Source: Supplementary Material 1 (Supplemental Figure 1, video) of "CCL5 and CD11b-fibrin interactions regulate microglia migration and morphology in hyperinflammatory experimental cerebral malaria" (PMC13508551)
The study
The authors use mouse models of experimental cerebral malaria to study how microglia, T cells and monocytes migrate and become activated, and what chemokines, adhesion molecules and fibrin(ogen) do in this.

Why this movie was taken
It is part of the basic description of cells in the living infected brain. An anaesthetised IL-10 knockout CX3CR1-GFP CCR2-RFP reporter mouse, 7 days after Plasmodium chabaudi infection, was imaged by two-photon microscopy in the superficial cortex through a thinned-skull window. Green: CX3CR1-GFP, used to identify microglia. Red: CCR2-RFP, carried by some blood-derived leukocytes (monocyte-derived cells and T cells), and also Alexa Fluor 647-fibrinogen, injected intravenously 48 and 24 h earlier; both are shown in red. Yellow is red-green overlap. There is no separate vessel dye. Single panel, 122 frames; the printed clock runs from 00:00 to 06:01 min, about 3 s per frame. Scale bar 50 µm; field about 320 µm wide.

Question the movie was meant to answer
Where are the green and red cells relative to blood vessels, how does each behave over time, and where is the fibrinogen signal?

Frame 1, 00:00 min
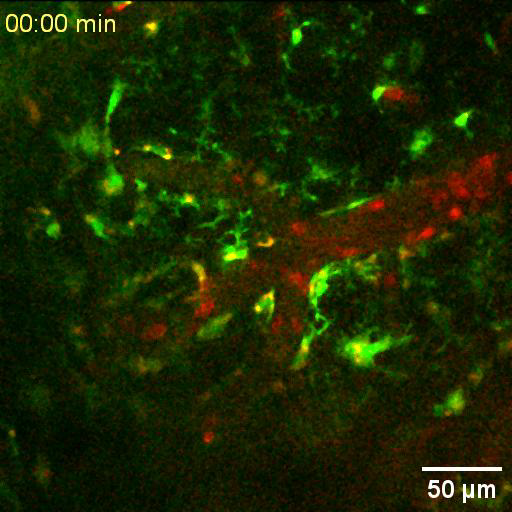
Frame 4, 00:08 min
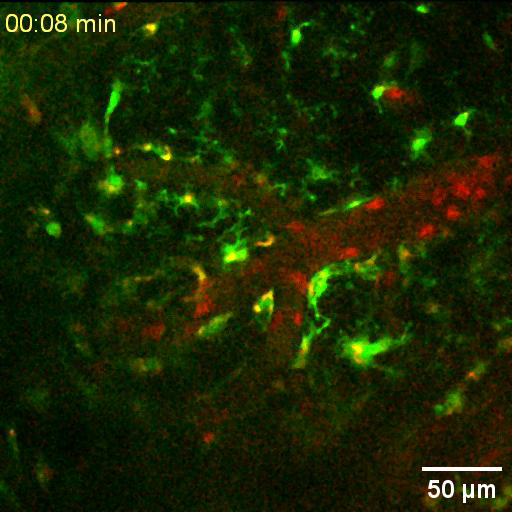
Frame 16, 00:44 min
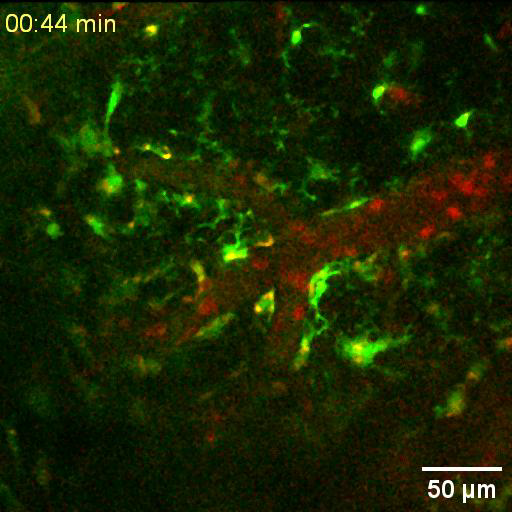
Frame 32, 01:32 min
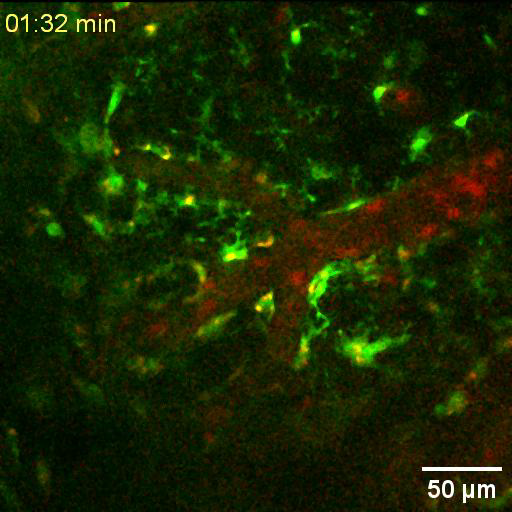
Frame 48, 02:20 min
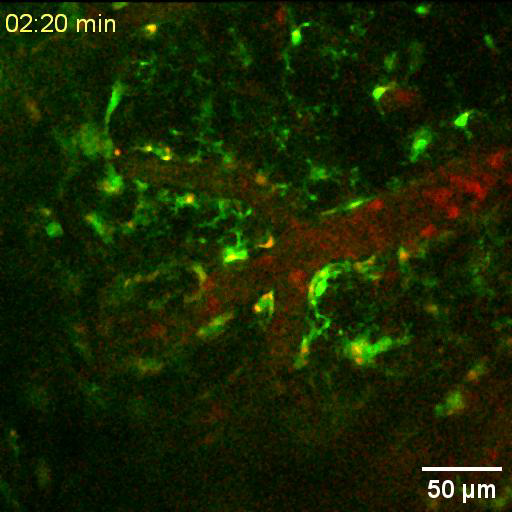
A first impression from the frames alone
A small stationary red body outside the main lumen, not discussed in the notes. Seen: a compact, weak red spot lies apart from the diffuse luminal band. It recurs at the same place through most of the movie, clearest around 00:00, 02:23-02:32 and 03:56-04:05, and its brightness fluctuates. Inference: it could be a leukocyte that had already left the vessel, a cell lodged in a capillary, or a fibrin(ogen) deposit beside the curving cell. The first would matter because the notes saw no cell cross the wall and the earlier work they cite places CD4 T cells and monocytes inside vessels. The shared red display and the lack of a vessel dye leave all three open.

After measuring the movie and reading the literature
Red spot lines up with faint side vessel
In a malaria-infected mouse brain, one small, nearly still red spot that looks as if it lies outside a blood vessel turns out, after averaging the movie, to line up with a faint band that is probably a side branch, so it is most simply a white blood cell held inside the bloodstream.

In cerebral malaria it matters whether white blood cells stay inside brain vessels or enter the tissue. The first reader saw one nearly still red spot that seemed to lie outside the main vessel and left three options open: an escaped leukocyte, a cell in a capillary, or a fibrin deposit. The decisive tests, a vessel dye, a z-stack and separated red channels, cannot be run on this file, so what follows is a ranking, not proof.

The spot is real. It is brighter than its surroundings in 122 of 122 frames, while the same measure on three patches of empty tissue averages near zero or below. It moves only about 1.3 um beyond tissue drift in six minutes, is not green bleed-through, and at 5 to 6 um is close in size to four red cells measured in the lumen. Its flicker is about what noise gives other fixed spots.

Averaging all frames adds something single frames hide: a faint red band, about 7 um wide, below the spot and on its axis. Its red exceeds both flanks in 95 to 98% of frames and it is present in odd and even frames. Similar strips were absent in all 24 directions tested around seven other spots. This is most simply a side vessel with the weak luminal red the authors themselves used to outline a vessel.

Several measurements count against that. The band is not greener than its left flank; its junction with the main vessel cannot be resolved just above the spot; and no red body was seen to pass along it, although the same test found a bright cell in another branch. A ridge search that first singled out this band and known vessels lost its specificity when bright places were included. Perfusion and depth therefore remain untested.

The best reading, at about 65%, is a CCR2-RFP leukocyte held in a side vessel. A clot there is next, because RFP and Alexa 647 share one colour. A leukocyte outside the vessel is less likely but not excluded.

The paper describes this movie as showing adherent and rolling intraluminal leukocytes and, in the parts read, does not mention this spot; Fig. 1 could not be opened. The nearest opened paper, from the same group, already reports adherent CCR2-RFP cells in infected mice, particularly in post-capillary venules; CD4 T cells in this model were found in vessels. Arrested perivascular T cells are known from P. berghei. The second movie does not cover this place. This single spot is probably an ordinary example of known adhesion.

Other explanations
1. Fibrin(ogen) clot in the same side vessel, about 15%: the shared red display cannot exclude it, and clots are described in this model (PMC10636186). Against: compact, cell-like size and shape. 2. Leukocyte outside the vessel, beside or above the band, about 12%: one plane and no resolved neck leave this open. Against: centred on the band's axis, no crossing seen, and T cells in this model were found inside vessels (PMC4995805). 3. Fibrin(ogen) deposit in the tissue, about 6%: the source paper mentions isolated puncta in the parenchyma. Against: alignment with the band. 4. Noise, codec artefact or bleed-through, under 2%: the spot is above zero in 122/122 frames with green depressed, and the band is in odd and even frames.

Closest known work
Nearest, opened in passages: PMC10636186, same group, model and reporter. Without vessel dye, CCR2-RFP+ cells were seen in vessels as circular cells of 10-15 um in uninfected controls, with many rolling and adherent in infected animals, particularly in post-capillary venules. Same: adherent red cells in vessels. Differs: this spot is not examined and is smaller (5-6 um FWHM). PMC4995805 (opened in passages): the vast majority of transferred CD4 T cells in infected IL-10 KO brain were inside lectin-labelled vessels, and those that seemed parenchymal were doubtful. Same logic; fixed sections, different label. PMC4102563 (opened in passages): P. berghei ANKA, monocytes adhere in post-capillary venules and none extravasated in up to 1.5 h. PMC4643016 (opened in passages): P. berghei ANKA, arrested perivascular T cells contacting CX3CR1-GFP cells, precedent for the outside-the-vessel rival; it used labelled endothelium. PMC8962364 and PMC8833245: search result only, leukocyte adhesion or obstruction in brain capillaries in other conditions. Left as new: nothing beyond the location of this one spot.

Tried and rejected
Single-orientation band template: 4 of 1,202 places matched or exceeded it. With free orientation, 39 of 1,632 matched on contrast alone, so continuity was added with cut-offs near the band's values. Repeating it without excluding bright places and with clipping gave 39 hits of 2,808, many on cells: not specific. Raised green in the band as lumen evidence: dropped, the sign differs between flanks. A visible funnel joining the main vessel: dropped, not resolved at y 246-262. Fluctuating brightness as biology: rejected. Wide-window centroids were noisy and replaced by 20-frame block means. Exchange of one cell for another near frames 8-10: suggested by shape, not established.

